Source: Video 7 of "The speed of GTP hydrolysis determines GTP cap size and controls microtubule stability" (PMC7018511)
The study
The authors purify recombinant human tubulin, wildtype or with a mutation at the catalytic glutamate 254 of alpha-tubulin, and use microscopy of single microtubules in vitro to ask how GTP hydrolysis relates to microtubule dynamics and to binding of end-binding (EB) proteins.

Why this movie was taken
It shows E254D tubulin (glutamate replaced by the shorter aspartate, designed to slow GTP hydrolysis) at 5 µM with 20 nM human mGFP-EB3, for comparison with a separate wildtype movie at the same concentrations. There are no cells: purified proteins are in a flow chamber at 30°C, with stable GMPCPP microtubule seeds attached to the glass. Magenta is the label-free iSCAT (interferometric scattering) signal of unlabelled microtubules; green is TIRF fluorescence of mGFP-EB3 and reports where EB3 is bound. Single merged panel. The printed clock (min:s) runs from 01:00 to 08:54, about 5 s per frame over 97 frames. Scale bar 5 µm.

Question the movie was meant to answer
How do the lengths and ends of individual mutant microtubules change over time, and where along them is EB3 found?

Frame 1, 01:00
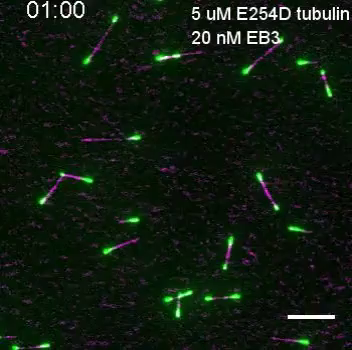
Purified E254D tubulin is polymerising from GMPCPP seeds, and a minute into the recording most microtubules already carry mGFP-EB3 at one or both ends. Tubulin dimers normally add to the ends with GTP bound to β-tubulin. Burial in the lattice then brings the next dimer's α-tubulin glutamate 254 against that GTP and triggers hydrolysis. Young lattice therefore forms a stabilising cap over older GDP lattice, and losing the cap allows catastrophe, the switch to shrinkage. EB proteins are known to prefer this young lattice, so EB3 serves as a proxy for the cap. The aspartate should slow hydrolysis, and the experiment asks whether this lengthens the EB3-binding region and changes how long microtubules grow.

The filaments are still short, roughly 2 to 6 µm. Many have EB3 at both ends, often with one patch larger, probably the faster-growing plus end; others show EB3 at only one end. Between or behind these patches the lattice is visible by iSCAT but poor in EB3. Much of it is probably GMPCPP seed, which EBs bind weakly, although unlabelled seed cannot be told from older grown lattice here. EB3-rich ends suggest recent assembly, but one frame cannot show growth or shrinkage.

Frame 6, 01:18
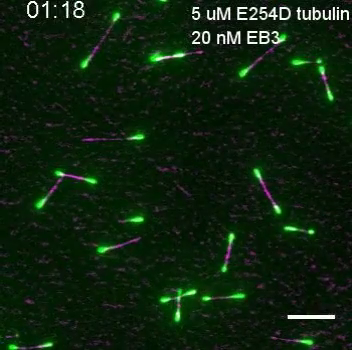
The mutant microtubules are growing, which confirms that the EB3-rich ends were assembling. Across the field the EB3-marked tips move outward by roughly 0.3 to 0.6 µm in 18 s, about 1 to 2 µm/min at the faster ends, and no filament visibly shrinks. Where both ends carry EB3, both extend, usually unequally, consistent with faster plus ends and slower minus ends.

EB3 stays concentrated at the tips rather than filling the new lattice. In several filaments, including the two short ones on the right side, the rear of a patch loses EB3 while its tip advances. Lattice behind the tip therefore probably still matures into a weakly binding state, so E254D seems not to have abolished that change.

Two short filaments that had EB3 at one end gain a spot at the other, and the upright one in the crossed pair gains EB3 just beyond the crossing. These are probably slower seed ends starting to elongate. Several other ends remain without EB3.

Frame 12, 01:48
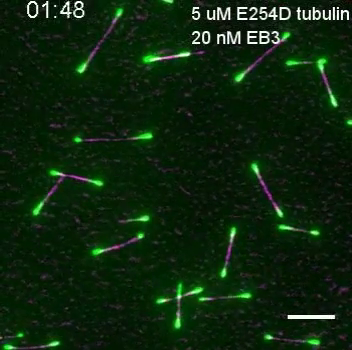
Seed ends that had been idle are now starting to elongate. Three bare ends acquire mGFP-EB3 at staggered times: first on the lower-right filament, then on the long horizontal filament at left, and around 01:38 on the tilted one below it. The first two then advance clearly. These are probably minus ends, and the staggering suggests that starting growth from a seed is a random, rate-limiting step.

Tips already growing continue without pausing or shrinking, adding roughly 0.4 to 0.9 µm in 30 s. EB3 patches travel with them without lengthening overall, and the short filament in the left group exposes EB3-poor lattice behind its tip. EB3 sites are therefore being lost about as fast as they form. Patches are about 1.2 to 1.9 µm long, blur included, and a given stretch of lattice stays EB3-rich for about a minute after the tip reaches it; the wildtype movie is needed for comparison.

Near the top, one EB3 patch slides about 0.6 µm along a filament whose far end stays bare, probably a second microtubule growing alongside it.

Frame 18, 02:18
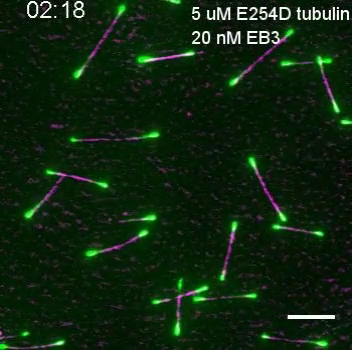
The E254D microtubules keep growing without a catastrophe, with tips adding about 0.4 to 0.9 µm in 30 s, similar to before. Where both ends carry mGFP-EB3, both still extend, so each end is probably holding a stabilising cap.

Lattice behind the tips continues to mature out of its EB3-binding state. Near the top, the stretch between two outward-moving EB3 patches loses signal while its lattice stays visible by iSCAT. The right-hand patch closes on a bare end that stays put, supporting a second microtubule growing alongside. On the upright filament of the crossed pair, continuous EB3 also becomes a separate patch at the advancing upper tip. The gap left above the crossing shows no iSCAT lattice either, so that segment has probably lifted from the glass, and its EB3 loss cannot be read as maturation.

Contact does not stop growth: at upper right, the horizontal microtubule's tip extends past its neighbour's end. The lower patch on the central upright filament dims while its tip still creeps outward, perhaps because the cap is shortening as growth slows. One bare end of the short left-centre filament remains idle.

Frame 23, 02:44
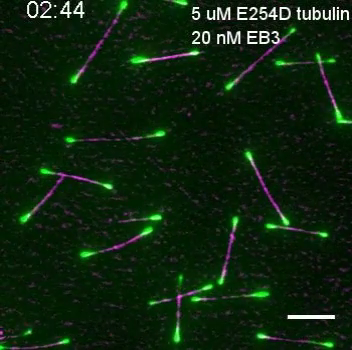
The E254D microtubules keep growing at both ends with no catastrophe, but EB3-bound regions are becoming more unequal between tips. The clearest burst is at the far tip of the horizontal microtubule beside the crossed pair. It advances about 1.3 µm in 26 s, roughly 3 µm/min, and around 02:34 its mGFP-EB3 patch becomes larger and brighter. Probably new lattice is temporarily forming faster than it matures, lengthening the cap.

Other tips show the opposite. EB3 shrinks and dims at the upper end of the slanted microtubule near the top, at the far tip of the upper-right horizontal one, and at the upper tip in the crossed pair, yet all three still creep outward. The crossed pair's tip still lacks visible lattice behind it, so it is probably lifted from the glass and its EB3 is under-reported. For the others, less EB3 does not mean imminent shrinkage. The dimmed lower tip of the central upright microtubule likewise retains EB3 and still advances.

At two places on the right, growing ends have met neighbours without collapsing. The bare end of the short left-centre filament remains idle.

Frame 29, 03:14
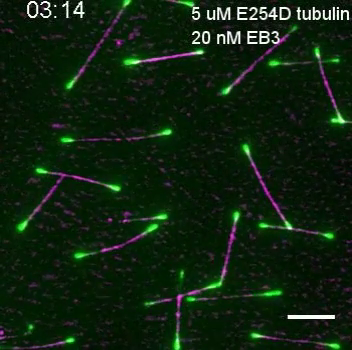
The E254D microtubules are still growing at both ends in most cases, again without a catastrophe. Typical faster tips add 0.6 to 0.9 µm in 30 s. The far end of the horizontal microtubule beside the crossed pair remains fastest, adding about 1.4 µm. Its mGFP-EB3 region stays long, near 2 µm, so its earlier burst has been sustained. Faster addition against a similar maturation time would give this longer cap.

The lower end of the central upright microtubule is one of the slower ends, adding about 0.4 µm, a pace similar to several other microtubules' slower ends. Its EB3 patch merges with that of the crossed pair's tilted microtubule as it grows into contact, so its own cap is hard to judge. It has not shrunk.

Contact still does not trigger disassembly. The long diagonal microtubule's lower tip grows onto its neighbour, and at far right a tip pushes about 0.8 µm past a junction. Both keep EB3. The bare left-centre end still lacks EB3, so it probably remains idle.

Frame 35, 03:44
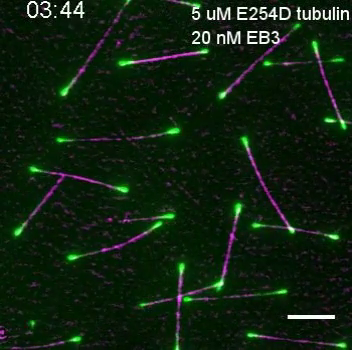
The E254D microtubules are still growing without a catastrophe, most clear tips adding about 0.4 to 1 µm in 30 s. The far tip of the horizontal microtubule beside the crossed pair has lost its lead. It adds only about 0.6 µm, and its mGFP-EB3 region shortens and narrows. This supports the cap following growth rate: with fewer new EB3 sites added, continuing maturation trims the region, yet enough remains to sustain growth.

The upper tip of the crossed pair's upright microtubule brightens around 03:28 as lattice beneath it becomes visible by iSCAT. Because both signals return together, the segment has probably settled toward the glass. This shows how a lifted end can look as if it had little cap when it is merely out of the TIRF illumination.

EB3 now protrudes below the contact at the central upright's lower end, so this slow end is probably growing past its neighbour. At far right, another tip clears its junction by about 0.7 µm.

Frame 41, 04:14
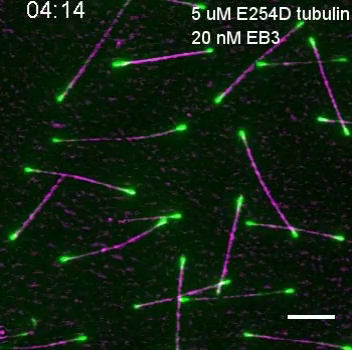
The E254D microtubules keep growing at both ends in most cases, still without a visible catastrophe. Clear tips add about 0.4 to 0.9 µm in 30 s, and mGFP-EB3 stays at those tips while the lattice behind them remains EB3-poor. Cap formation and maturation are therefore still roughly balanced.

Microtubules are now separating after contact. The crossed pair's tilted filament pushes about 0.7 µm beyond the central upright, and the upright's own lower end emerges below the junction. That end carries weak, slender EB3 and has gained about 0.4 µm, so its slower growth continues through the contact. The long diagonal microtubule's lower tip also clears its neighbour, so these tips slide past one another without losing their caps.

In the lower-left corner, an EB3-decorated filament becomes visible from about 03:54. It appears too abruptly for the growth rates seen elsewhere, so it probably settled into the TIRF illumination rather than newly assembling there. The left-centre bare end remains idle.

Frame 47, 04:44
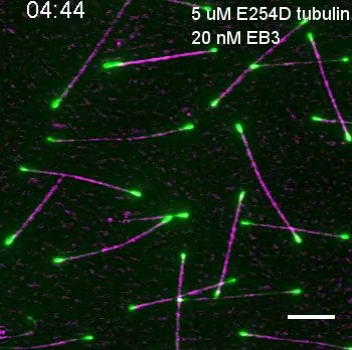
The E254D microtubules keep elongating from both ends in most cases, still with no clear catastrophe. Most faster tips add about 0.6 to 1 µm in 30 s, and lattice behind them remains mostly poor in mGFP-EB3, so maturation continues to keep pace with assembly.

Cap size cannot be read from every EB3 region. The upper-left horizontal microtubule's faster end gains about 1 µm and keeps the longest region, above 2 µm. Its iSCAT signal is also clearly stronger than that of single filaments nearby, so this is probably two microtubules side by side with staggered tips, not one long cap. The upper-right horizontal one's far tip gains only about 0.2 µm as its patch shrinks, but lattice leading to it is barely visible, so height may contribute. The central upright's slow lower end gathers a brighter, compact patch while advancing only about 0.4 µm, so cap size is not set by speed alone, or this tip has settled closer to the glass.

Two more horizontal microtubules' near ends reach neighbours and keep EB3. In the lower-left corner, the recently visible filament loses EB3 at its end without visible shortening; a height change is possible. The left-centre bare end stays idle.

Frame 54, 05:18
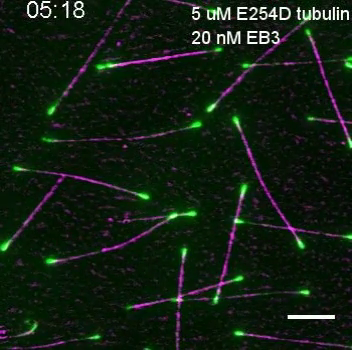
The E254D microtubules continue to grow at both ends in most cases with no catastrophe, clear tips adding about 0.5 to 0.9 µm in 34 s. The central upright's lower end speeds up, gaining about 0.7 µm against 0.4 µm before. It had already gathered a brighter EB3 patch, so some earlier growth may have gone unseen, or its cap built up before it sped up. By contrast, EB3 fades at the left end of the crossed pair's tilted microtubule, which still creeps outward by about 0.3 µm. The newest lattice there is also nearly invisible by iSCAT, so this end is probably lifting from the glass, and its cap may be larger than it looks.

The upper-right horizontal microtubule's near tip passes its neighbour by about 0.8 µm, and another tip reaches the central upright's lattice; both keep EB3. The upper-left horizontal filament's long EB3 region now resolves into two patches in line, as expected for two microtubules growing side by side.

In the lower-left corner, EB3 returns along a hooked filament end. This favours a flexible end moving in and out of the TIRF illumination over cap loss. The left-centre bare end stays idle.

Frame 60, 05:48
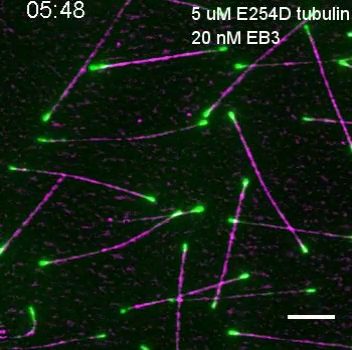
The E254D microtubules keep adding tubulin at both ends in most cases, still without a catastrophe, and most clear tips gain about 0.4 to 0.9 µm in 30 s. The left end of the crossed pair's tilted microtubule, where mGFP-EB3 had faded, regains a compact patch and lies about 0.7 µm farther out. The lattice joining the patch to the rest of the filament is almost absent by iSCAT and bends slightly aside, so this looks like a loose end above the glass that has swung back into the TIRF illumination. Its EB3 loss was therefore probably not a lost cap, and it did not lead to shrinkage.

Patch size still fluctuates tip by tip. EB3 grows at the leading tip of the short left-centre group as it gains about 0.9 µm, but shrinks at the central upright's lower end, which still gains about 0.5 µm.

Two tips converge near the centre top and both keep EB3. In the lower-left corner, the hooked end straightens upward with EB3 along it, supporting a flexible, loosely held tip. The left-centre bare end stays idle.

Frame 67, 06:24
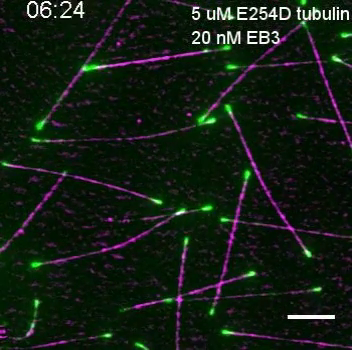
The E254D microtubules are still elongating at both ends in most cases, without a clear catastrophe. Clear tips gain about 0.6 to 1 µm in 36 s, and mGFP-EB3 remains mostly tip-bound, so lattice maturation still follows assembly closely.

The exception is again the left end of the crossed pair's tilted microtubule. Its EB3 patch fades over the second half of the interval and the end appears to advance only about 0.1 µm. Because the outer lattice is also faint by iSCAT, drifting away from the glass probably explains much of this, and a true pause cannot be established. The central upright's lower end, by contrast, keeps growing by about 0.8 µm with a compact EB3 patch.

On the upper-left horizontal filament, a second EB3 patch becomes visible about 2 µm behind the leading right-hand tip. This is probably the end of the second microtubule in the pair.

The two tips that met near centre top grow past each other, both retaining EB3. In the lower-left corner, the upturned filament now concentrates EB3 at its tip and near its bend, leaving a weaker stretch between. The left-centre bare end still has no EB3.

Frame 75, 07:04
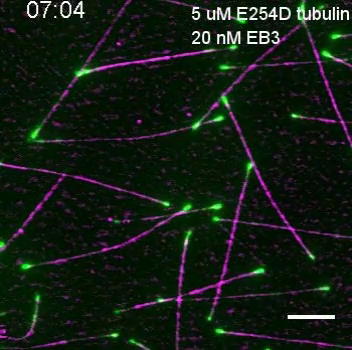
The E254D microtubules still add tubulin at most ends, with no clear catastrophe by seven minutes. Clear tips gain about 0.7 to 1.2 µm in 40 s, close to earlier rates, so the mutant lattice is sustaining long, uninterrupted growth.

The long diagonal's lower end is the informative exception. It slows to about 0.4 µm in the interval, and its mGFP-EB3 patch starts to shrink and dim. Its lattice stays clearly visible by iSCAT close to the tip, so lifting is unlikely and the cap has probably shortened as growth slowed.

Two other weak ends are harder to read. The left end of the long curved microtubule curls and loses most of its EB3 by about 06:44, before the slanted neighbour's bright tip reaches it, and the left end of the crossed pair's tilted microtubule remains faint while it advances about 0.5 µm. Neither clearly shortens, and both may be off the glass.

Growing tips now reach the long diagonal microtubule and, from its own upper end, the slanted one; both keep EB3. The hooked filament loses EB3 around its bend while its tip extends about 0.5 µm. Faint EB3 has just appeared beyond the left-centre bare end, perhaps the start of growth there.

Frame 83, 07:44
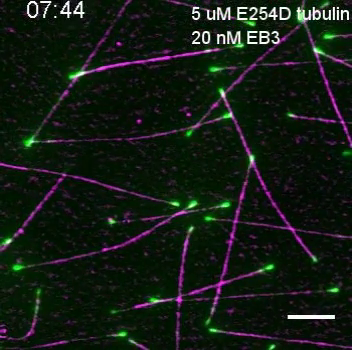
The E254D microtubules are still elongating without a visible catastrophe; most clear tips add 0.6 to 1.1 µm in 40 s and mGFP-EB3 travels with them. Growth and lattice maturation therefore remain roughly balanced after more than seven minutes.

The left-centre end, bare for six minutes, has begun to grow. Its EB3 patch emerged at about 07:04 within about 0.4 µm of the bare end, and by 07:44 it lies about 0.5 µm farther out, a rate typical of slower ends. Starting growth from a seed can thus be delayed by minutes, although a short stretch may have formed unseen before EB3 appeared. A nearby stationary particle overlaps the patch.

The long diagonal's lower end continues to falter, gaining only about 0.4 µm as its EB3 patch dims further. Its lattice remains visible by iSCAT, so the cap is probably small and growth genuinely slow. It does not shrink. The left end of the crossed pair's tilted microtubule also gains only about 0.4 µm with weak EB3, but it is probably lifted.

Tips now reach or cross other lattices at several sites: the central upright's upper end meets the long diagonal, whose own upper end emerges beyond its slanted neighbour. EB3 persists at both, so contact still does not trigger cap loss.

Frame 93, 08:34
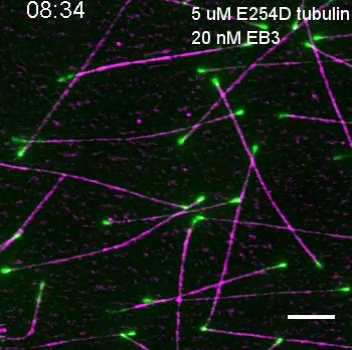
The E254D microtubules are still growing without a visible catastrophe, and most clear tips gain about 1 to 1.5 µm in 50 s, a rate close to earlier ones. Crossings act as fixed landmarks for lattice maturation. Where the central upright meets the long diagonal, the junction becomes EB3-rich as the tip arrives and falls to half about 50 s later while mGFP-EB3 moves on with the tip. EB3 sites therefore last roughly 45 to 60 s; overlap and blur limit precision.

The long diagonal's lower end comes closest to losing its EB3. It barely advances until about 08:04, when only a trace of EB3 remains although its lattice is still visible by iSCAT almost to the tip. EB3 then returns and growth resumes, giving about 0.6 µm over the interval. A cap too small to see well may thus prevent shrinkage until assembly recovers.

The left-centre end keeps growing: its EB3 patch moves about 0.6 µm outward, past the stationary particle. The long curved microtubule's left end again carries a patch, now beyond its slanted neighbour.

Three tips meet neighbours near the centre and bottom, where merged EB3 obscures individual caps but no lattice retreats. Weak-EB3 ends at lower left and far right advance more slowly.

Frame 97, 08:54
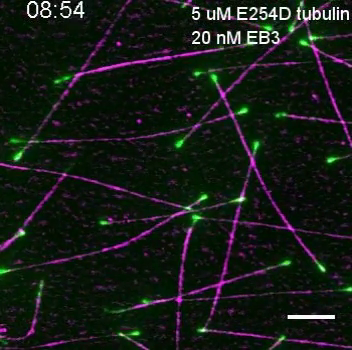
The E254D microtubules end the recording as they have behaved throughout, growing at both ends in most cases with no visible catastrophe. Most clear tips add about 0.3 to 0.6 µm in 20 s, and the longest filaments in view now exceed 20 µm. mGFP-EB3 is still confined to roughly the last micrometre. Persistent growth therefore does not come from an ever-lengthening EB3-binding zone: the lattice keeps maturing, yet the caps hold. Slower hydrolysis could explain this stability, but only the wildtype movie can show whether it is unusual.

A weakly marked end at the far right brightens within about 4 s, then advances roughly 0.7 µm in all. Such a sudden gain suggests that it settled into the TIRF illumination, so its earlier weak EB3 may not have meant a small cap. The long diagonal's lower end regains EB3 more gradually while growing about 0.6 µm, now among the faster ends. There, patch size and growth rate have recovered together after falling together, as expected if the cap follows assembly. Tips at upper right and near the centre reach or cross neighbours, all keeping EB3.

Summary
Purified E254D tubulin adds to both ends of stable seeds. Newly added lattice binds mGFP-EB3, then matures into a state that binds it poorly, leaving an EB3 patch that travels with each tip. At 01:00 most filaments are about 2 to 6 µm long and several ends are bare; by about 01:50 most of these have started to grow, and the left-centre end follows only at about 07:04. On most microtubules one end grows at about 1.3 to 1.6 µm/min and the other at about 0.8 to 1.0 µm/min. The long diagonal microtubule lengthens from about 4 to 24 µm by 08:54. From about 02:44 onward tips meet and cross neighbours without collapsing. No catastrophe is visible. The long diagonal's lower end slows from about 06:40 as its EB3 dwindles to a trace at 08:04, then recovers both. Several other weak ends also lack lattice signal and are probably lifted from the glass. The upper-left horizontal filament is probably two microtubules side by side.

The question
Largely answered. Individual E254D microtubules lengthen from both ends throughout with no sustained shrinkage, shown best at 01:00, 02:44, 04:44, 06:24 and 08:54. EB3 occupies roughly the last 1 to 2 µm of growing ends, and a given stretch of lattice stays EB3-rich for about 45 to 70 s, so the mutant still matures its lattice. In the companion wildtype movie at the same concentrations, ends grow at only about 0.3 to 0.7 µm/min and repeatedly shrink back toward the seed, more than ten times on four microtubules followed; EB3 patches are about 0.5 to 0.7 µm long, near the blur limit, and last about 25 to 45 s at a site. Mutant ends are thus steadier and carry longer EB3 regions. Part of the length comes from faster growth, but the longer stay at each site suggests slower maturation too. GTP hydrolysis is not measured, polarity is unlabelled, and tips leaving the field or the glass limit the record.

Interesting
1. A weakly marked end persists. The long diagonal's lower end drops to about 0.4 µm/min and nearly loses EB3 by 08:04, with its lattice still visible, then regrows at about 2 µm/min. A very small cap, or one EB3 reports poorly, may suffice. Confidence is moderate, from one end; the crossed pair's tilted microtubule looked similar (05:18, 06:24) but was probably lifted. Test: calibrate tip height, and wash out tubulin to time cap loss against EB3 signal.

2. Opposite ends differ by only about 1.4- to 1.8-fold across most microtubules. Wildtype ends at this concentration also differ unevenly, so the mutation need not alter asymmetry. The rates are fairly sure, the meaning is not. Test: polarity-marked seeds with both tubulins over a concentration series.

3. EB3 patches shrink during the recording, from about 1.6 to 1.2 µm at faster ends, although those ends keep a steady growth rate. Bleaching, or free EB3 being taken up by the growing amount of lattice, could explain this without a real change in the cap; early signal also saturates, exaggerating the trend. Confidence is low to moderate. Test: vary EB3 concentration and illumination.

